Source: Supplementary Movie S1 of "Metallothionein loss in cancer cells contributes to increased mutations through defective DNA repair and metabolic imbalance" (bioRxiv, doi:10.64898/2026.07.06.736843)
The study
The authors use shRNA to lower metallothionein 2A (MT2A), a small zinc- and cadmium-binding protein, in the human high-grade serous ovarian cancer line CAOV3, and test what this does to mutation, DNA repair and metabolism.

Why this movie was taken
It is the control for a live-cell assay of base excision repair. The cells carry a scrambled non-targeting shRNA (shScr); a companion movie shows an MT2A knockdown line. Cells were transfected by lipid reagent with a synthetic DNA probe that contains a uracil lesion and is protected by mirror-image L-DNA. Its CY5 dye is quenched by BHQ2 until repair enzymes (UNG, then APE1) cut the probe. Red is presumably the CY5 channel, over a grey transmitted-light image. One panel, 23 frames, imaged hourly; the methods say movie imaging began 4 h after transfection. No clock or scale bar is visible in the frames seen; scale is not stated.

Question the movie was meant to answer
In control cells, when and where does probe fluorescence appear, and does its amount or location change over time?

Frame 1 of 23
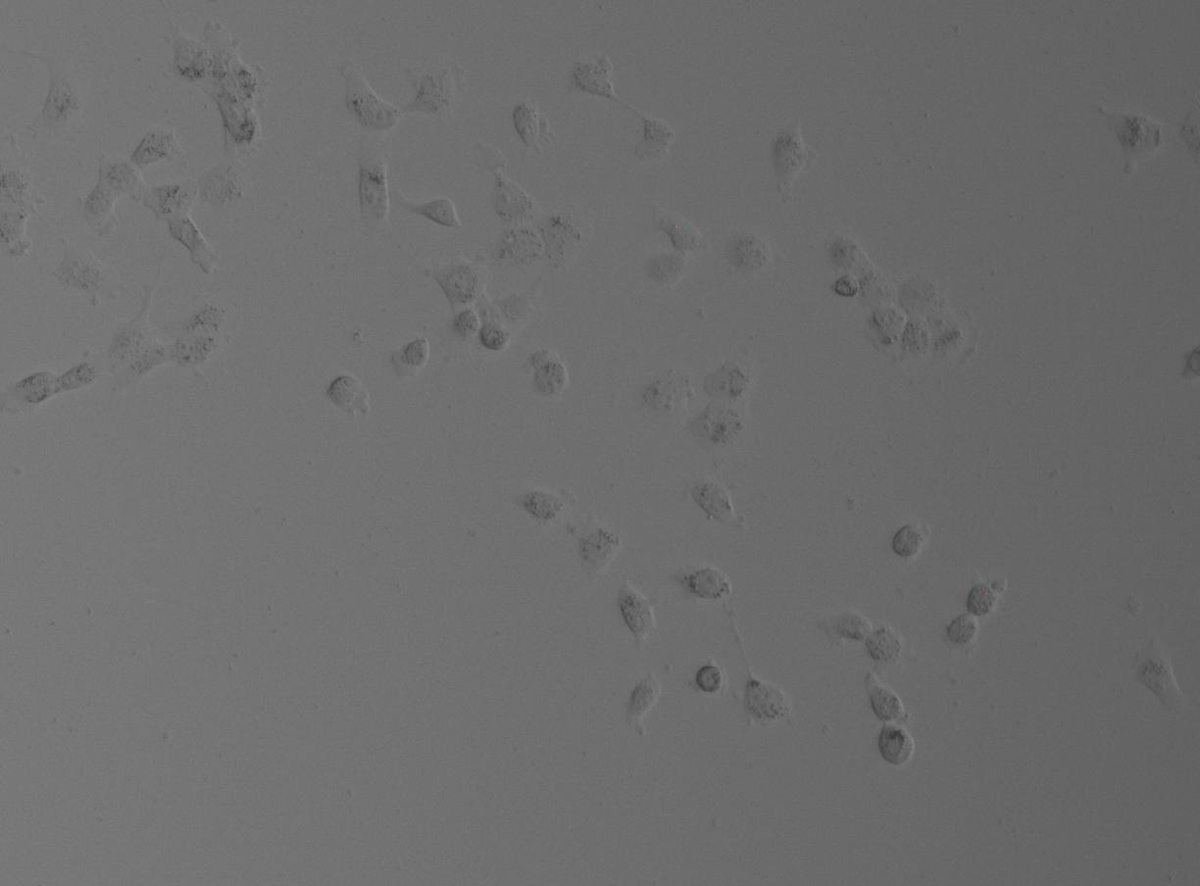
These CAOV3 ovarian cancer cells keep normal MT2A levels, since their shRNA has no target, so they should show the line's baseline base excision repair. In human cells, UNG removes uracil from DNA, leaving a baseless site, and APE1 then cuts the backbone beside it. The probe borrows those two steps: the cut frees CY5 from BHQ2, so fluorescence reports how much cut probe a cell holds, not repair of the cell's own genome. The L-DNA cap should block ordinary nucleases, which recognise natural D-DNA. The probe must first get in; lipid complexes usually enter by endocytosis, and only DNA that escapes endosomes can meet the enzymes, which are mostly nuclear, with some UNG and APE1 in mitochondria. Signal will therefore depend on uptake and escape as well as enzyme activity.

About 4 h after transfection, almost no cell has detectably unquenched probe. The only candidates are two faint specks, one within the upper cell of a rounded pair and one in a small spindle-shaped cell, both too weak to assign to a compartment. Most probe is probably still intact, trapped or not taken up. The cells are sparse; many are spread and joined by thin processes, so they are attached, while others are rounded, which could mean division, loose attachment or transfection stress.

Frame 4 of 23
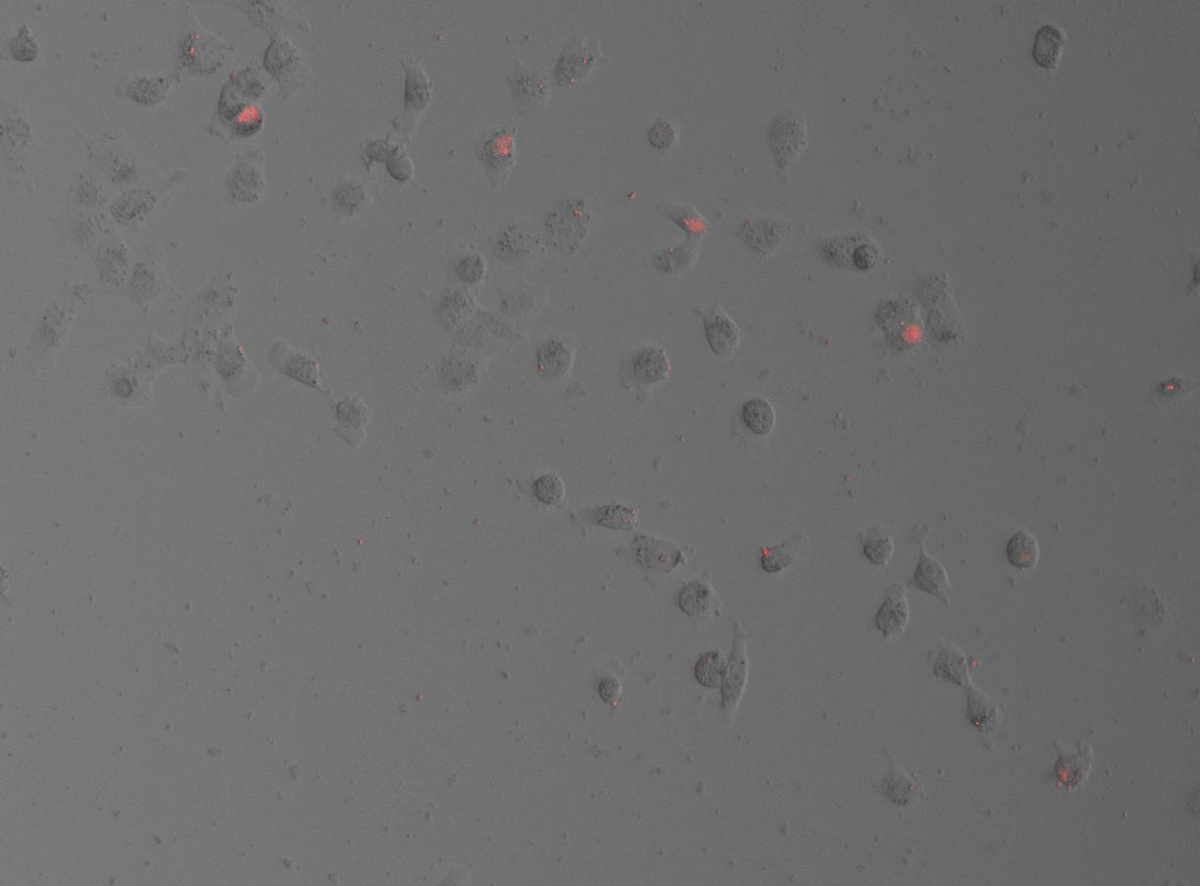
Probe cleavage has probably begun in a minority of the control cells, about 7 h after transfection. Four cells now hold a compact, broad patch of CY5. Two of these patches were visible an hour earlier and have since brightened; the other two are new. In one spindle-shaped cell, a single speck was present for at least two hours before the patch appeared, which fits probe waiting in an endosome, escaping and then meeting UNG and APE1. Patch size and shape suggest the nucleus, where L-DNA-capped beacons collect in HeLa cells (PMC12379181), but without a nuclear stain a perinuclear cluster of vesicles is also possible.

Many other cells carry only small puncta, probably probe in endosomes or lipid complexes. A few comparable specks lie off the cells, where repair is not expected, so puncta alone may reflect incomplete quenching or damaged probe. Most of the small particles settling between the cells stay dark, however, so any probe they carry is still quenched. Most cells remain without a patch although the line shares the same enzymes. Uneven delivery and escape could explain this, but delivered APE1 beacons also switch on unevenly between HeLa cells (PMC12379181), so differences in enzyme activity remain possible.

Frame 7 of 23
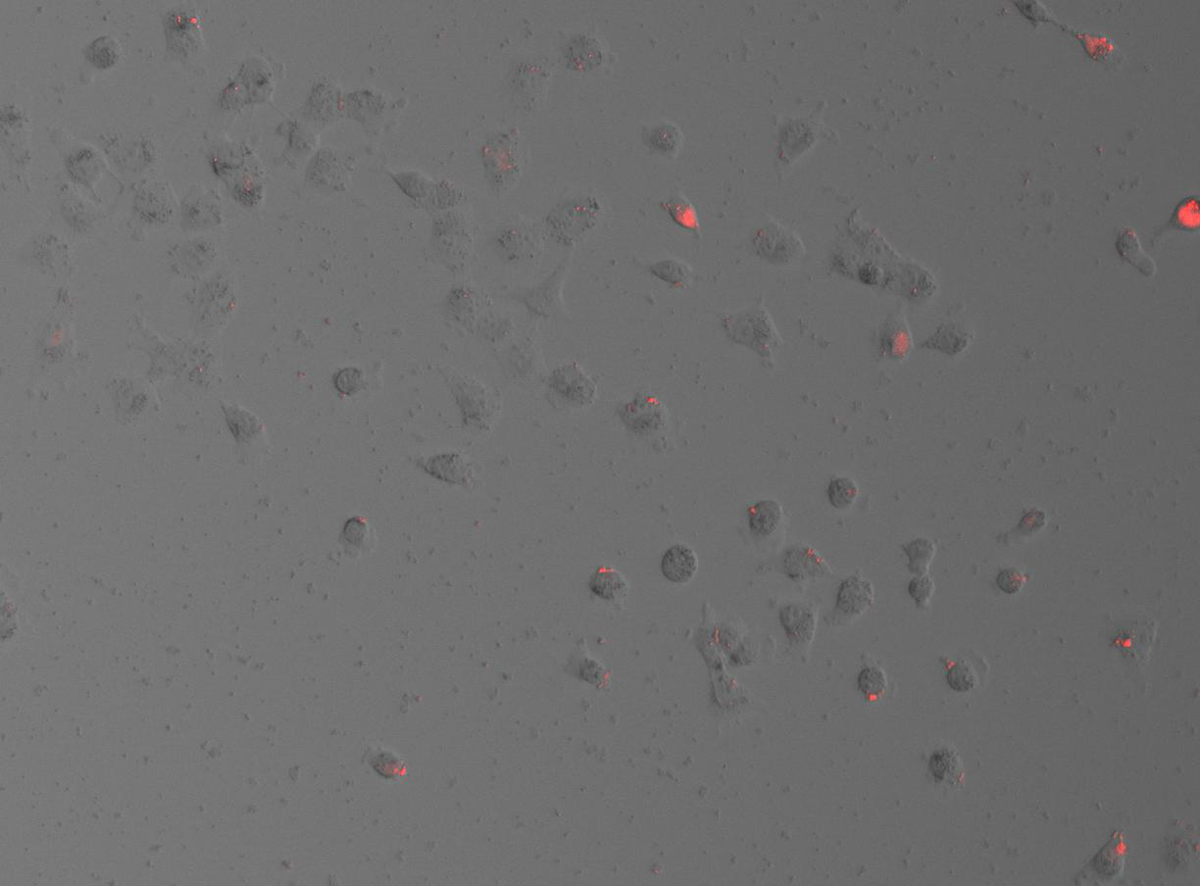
By about 10 h after transfection, more control cells carry CY5 signal, but the first broad patches have diverged. The spindle-shaped cell has brightened about fivefold and kept its signal, and the cell beside the right-hand cluster has held its patch, somewhat dimmer. The other two faded over these three hours to weak speckles or puncta. A fainter round patch in a cell near the left edge came and went faster: it appeared at about 8 h, peaked an hour later and has largely faded now. Fluorescence is therefore not a simple running total of cleavage, but the balance of new cleavage against loss. Cut fragments probably disperse, degrade or leave the cell; bleaching or a focus shift could contribute, although bleaching alone fits poorly with the spindle cell's gain.

Puncta have become more common and often sit near cell margins, suggesting continued uptake or vesicle trapping rather than repair. Near the top right corner, a cell went from a single speck to bright clusters within an hour. The brightest cell lies at the right edge, so its onset cannot be followed reliably. Most cells still lack a broad patch.

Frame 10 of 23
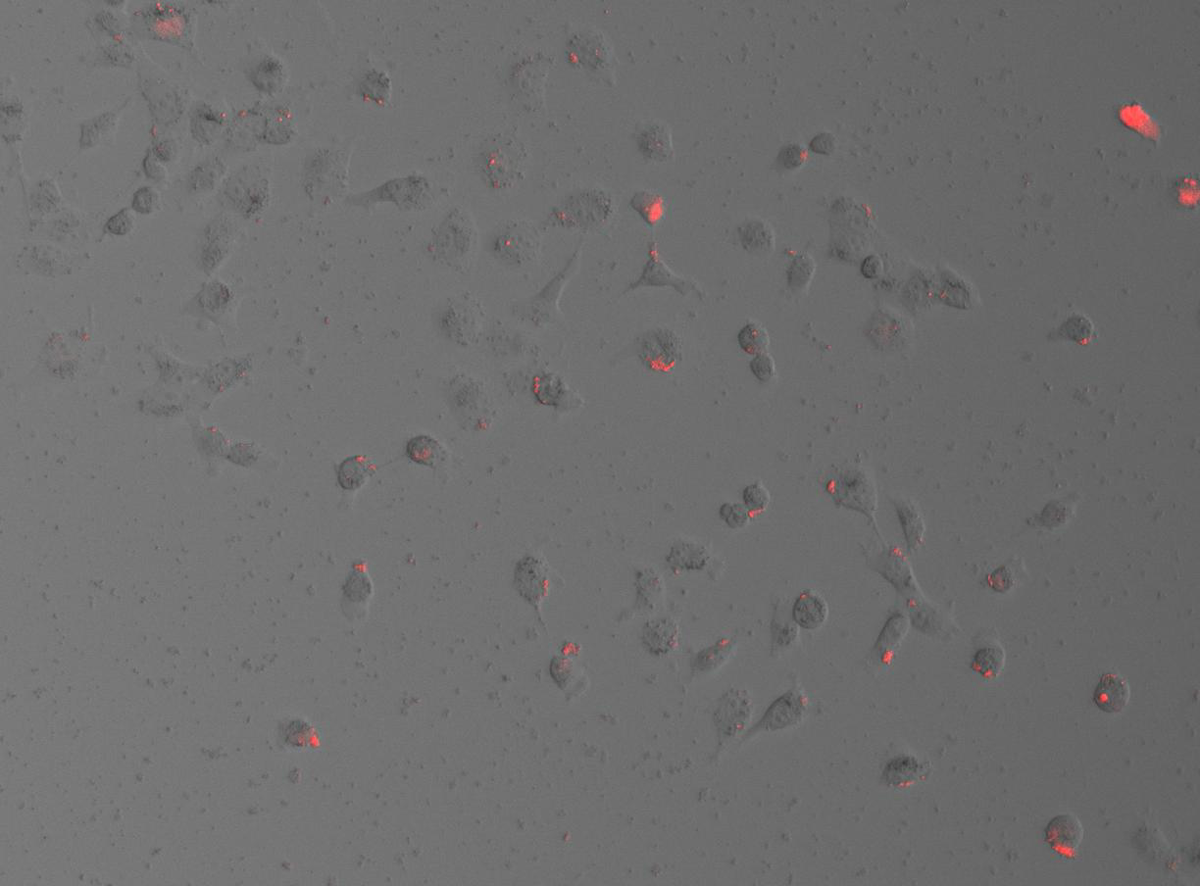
Probe signal is now spreading through whole cells in a few controls, while most still hold it in marginal puncta. The top right cell went from bright clusters to strong CY5 across nearly its whole body within about two hours, which fits mass escape from vesicles followed by cleavage. Loss of membrane integrity in a dying cell could do the same. At the upper left, a cell that carried puncta for hours gained a broad, nucleus-sized patch within the last hour.

The spindle cell stays bright, but the patch beside the right-hand cluster has faded to speckles as its cell flattened, so three of the first four patches have now declined.

Puncta are growing into clusters or crescents at one side of many cells, probably as motile cells gather complexes at the surface or in vesicles; this need not be repair. Near the upper right, one cell has become two smaller ones, probably by division, with puncta visible in only one, so division may also share out probe unequally.

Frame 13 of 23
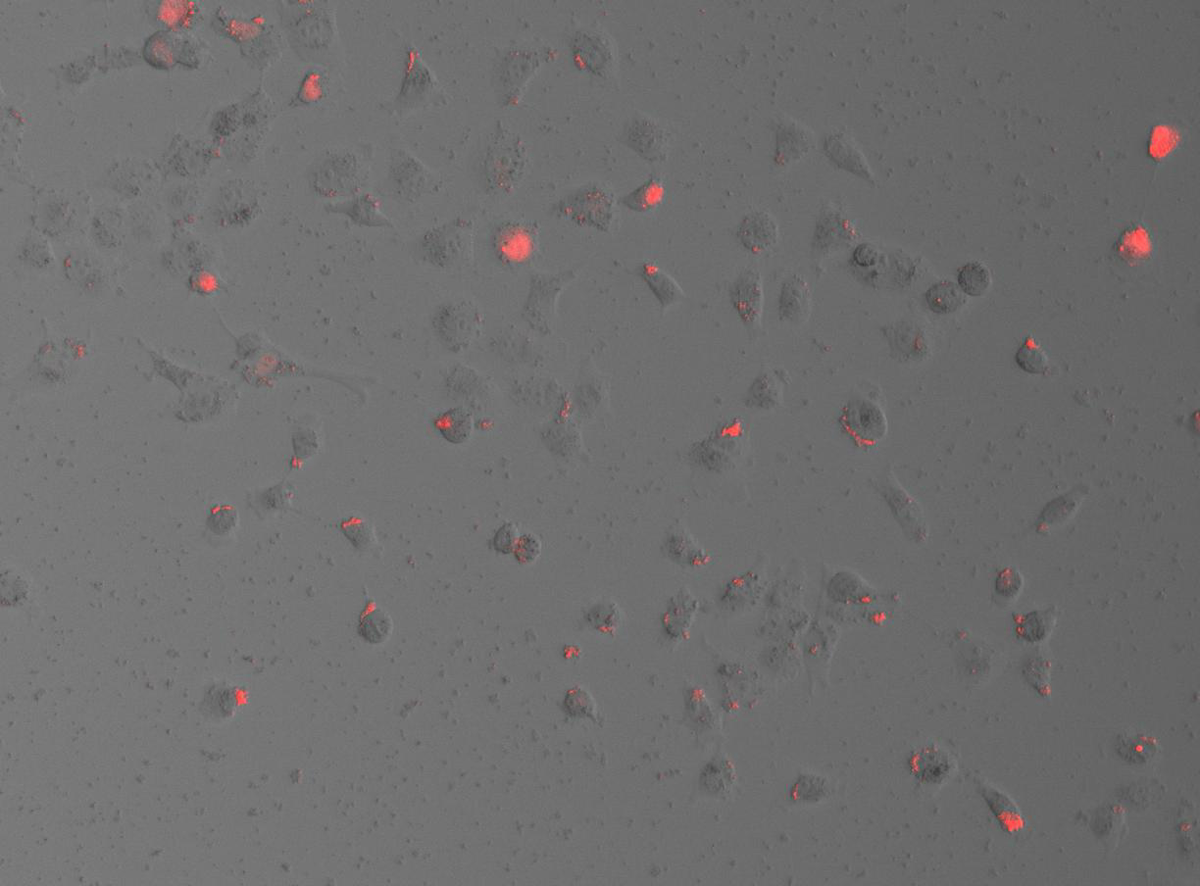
By about 16 h after transfection, more control cells have turned on broad probe signal, abruptly and out of step. A flattened cell just left of the spindle cell carried only small puncta, then gained a round, central CY5 patch within an hour and kept it as it brightened. This fits threshold-like vesicle escape and nuclear cleavage, though probe supply and enzyme activity remain entangled. Several upper-left cells show broad or compact patches only in the last hour, and the punctate cell near the right edge has filled in. These gains, with the spindle cell still bright, suggest cleavage now outpaces loss in more cells.

The top right cell stays bright while moving and changing shape, which weakens my dying-cell alternative. Elsewhere, marginal clusters persist for hours without spreading, in one lower-right cell at its trailing end, so much probe probably remains trapped. The pair near the upper right has re-spread, supporting division.

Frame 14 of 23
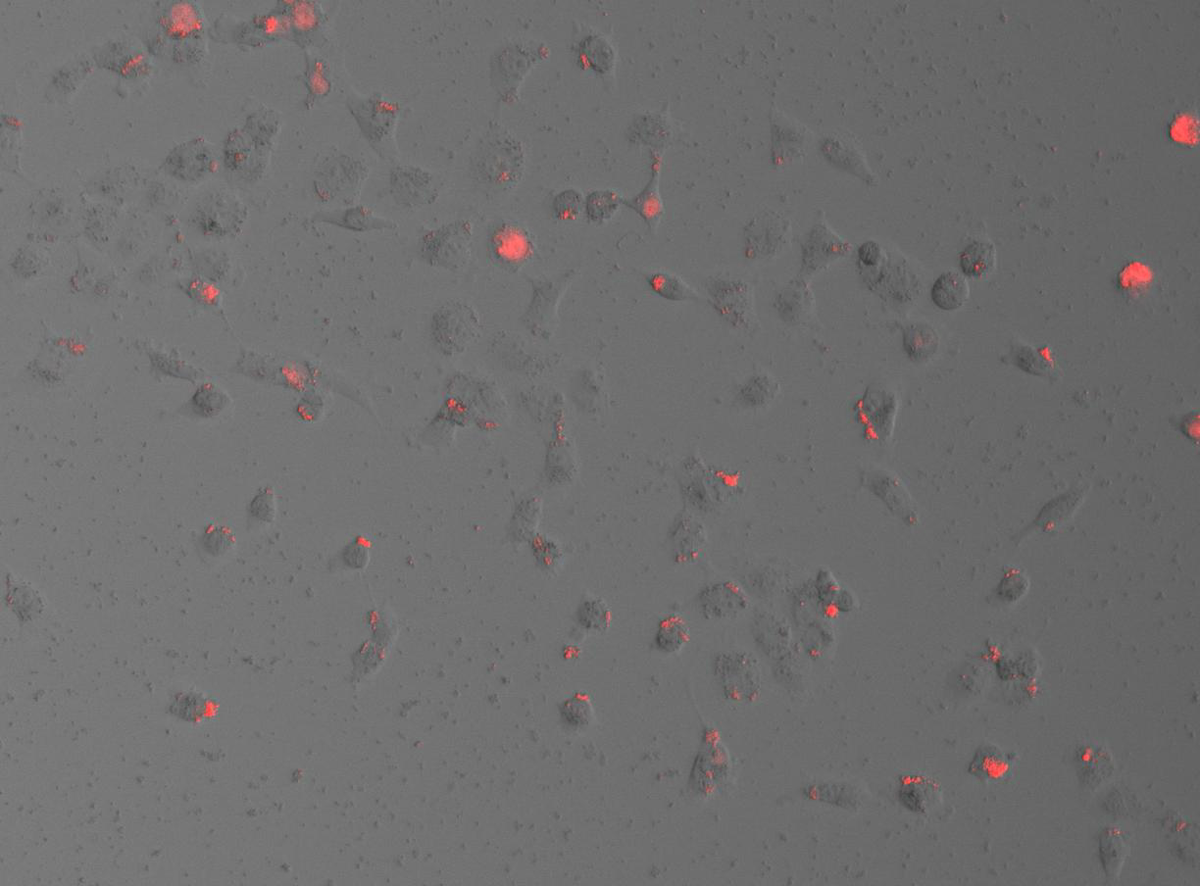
By about 17 h after transfection, the control cells are still gaining and losing unquenched probe independently, with no field-wide jump. The spindle cell, bright for hours, dimmed clearly within this hour while lengthening and extending a thin process to a neighbour. A round central patch remains, so it still fits the nucleus, but cleaved probe is probably now lost or diluted faster than it is made; spreading or a focus shift could add to the drop. The flattened cell just left of it stays bright, which argues against uniform bleaching. A top-left cell has gained a broad patch, and a cell below the rounded pair at upper right shows a faint one where it had a speck.

Beside the spindle cell, one spread cell has been replaced by two small rounded ones, probably daughters, with most puncta in one, supporting unequal sharing. Elsewhere, marginal clusters persist as cells change shape, including one crescent that has become coarser clumps, suggesting regrouped vesicles or surface complexes rather than escape.

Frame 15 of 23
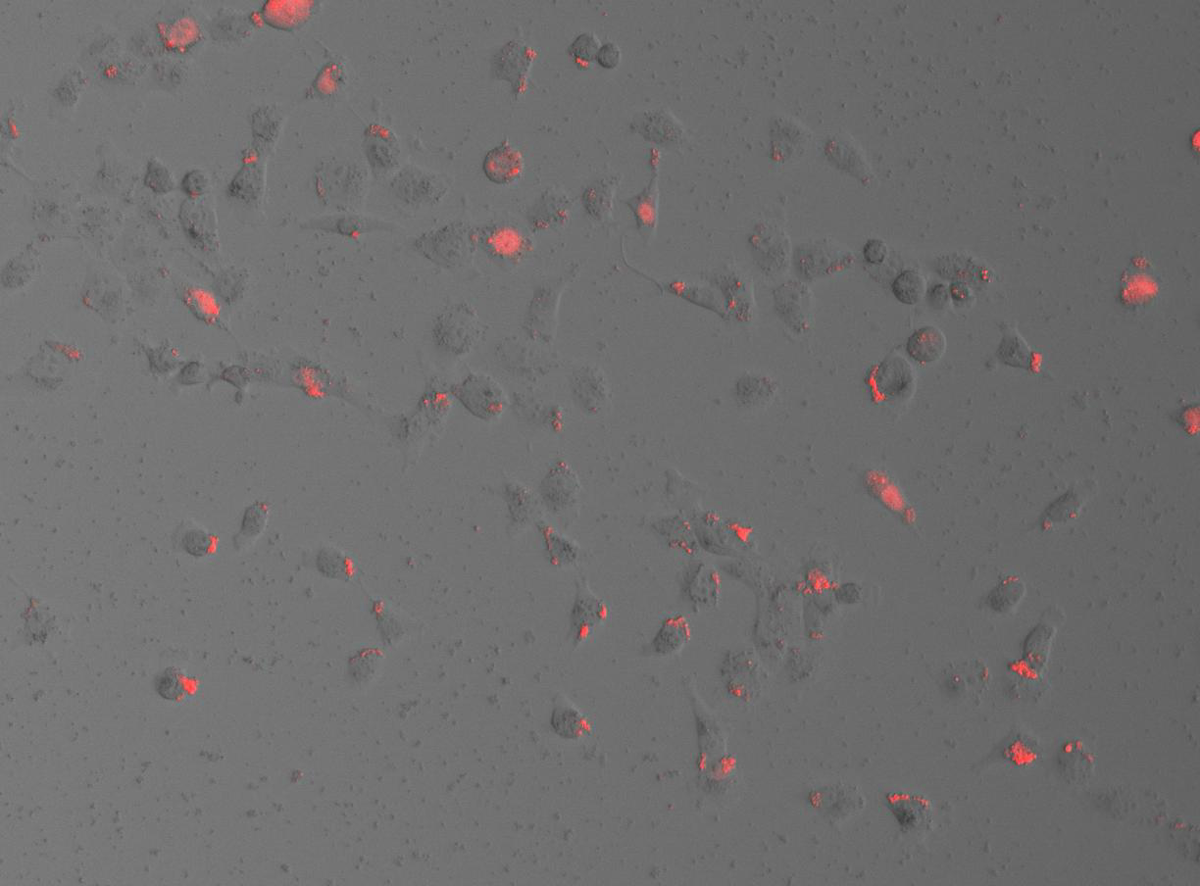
About 18 h after transfection, one more control cell shows the abrupt switch to broad probe signal. The elongated cell below the crescent-bearing cell at right held only two small puncta an hour ago; CY5 now fills much of its body and is strongest in a central oval that fits its nucleus. So few visible puncta beforehand suggest that most of its probe was still intact and quenched, hence dark, then escaped and was cut. Its crescent-bearing neighbour has far more marginal signal yet stays dark inside, so bright puncta do not predict cleavage.

A spread cell left of top centre has apparently rounded and gained diffuse and speckled CY5; mitotic entry or stress could explain the rounding. Nearby, one cell has become a rounded pair with puncta mainly in one, again fitting unequal sharing. The spindle cell's central patch persists.

The cell that showed a faint patch below the rounded pair has itself rounded and now touches the crescent-bearing cell. Its CY5 appears mainly as specks. Vesicles are the simplest reading, but rounding has rearranged the cell, so whether the earlier patch was nuclear probe stays open.

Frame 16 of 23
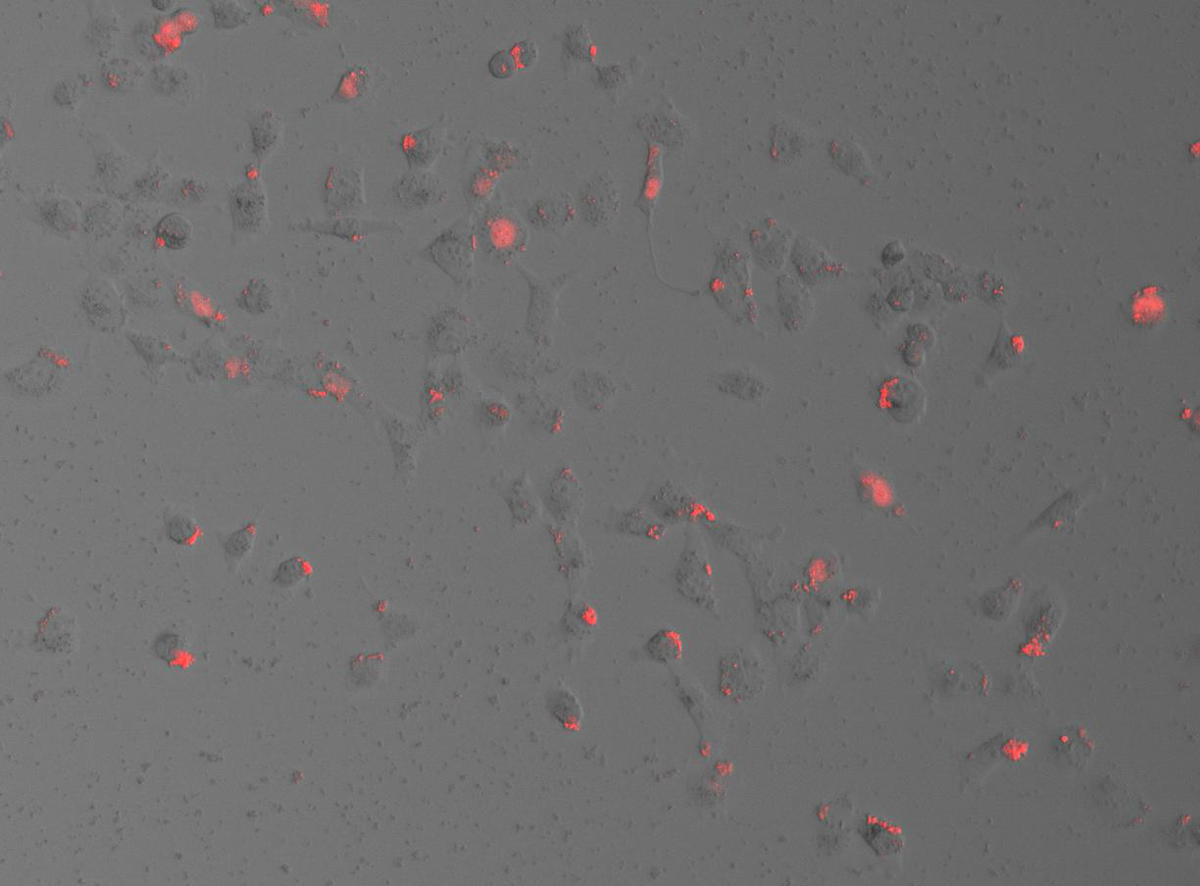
Two control cells have probably newly released probe where the repair enzymes can cut it. In the cluster left of and below the elongated cell, loose CY5 clumps at a cell's edge now adjoin a smooth, round, nucleus-sized patch, and a cell in the left-hand chain has gained a fainter oval one. The clumps beside the first patch fit vesicle escape followed by cleavage, although vesicles packed around the nucleus could look similar. The elongated cell has shortened, but its central signal has persisted for a second hour, so its switch was no one-frame flicker.

Division is also redistributing probe. The rounded cell touching the crescent-bearing cell has become two small ones, both with puncta, so sharing is not always lopsided. The rounded, diffusely labelled cell left of top centre has apparently become two, one with a compact patch and the other mostly speckled, which favours mitosis over stress. The crescent-bearing cell still lacks broad internal signal, so its probe probably remains trapped.

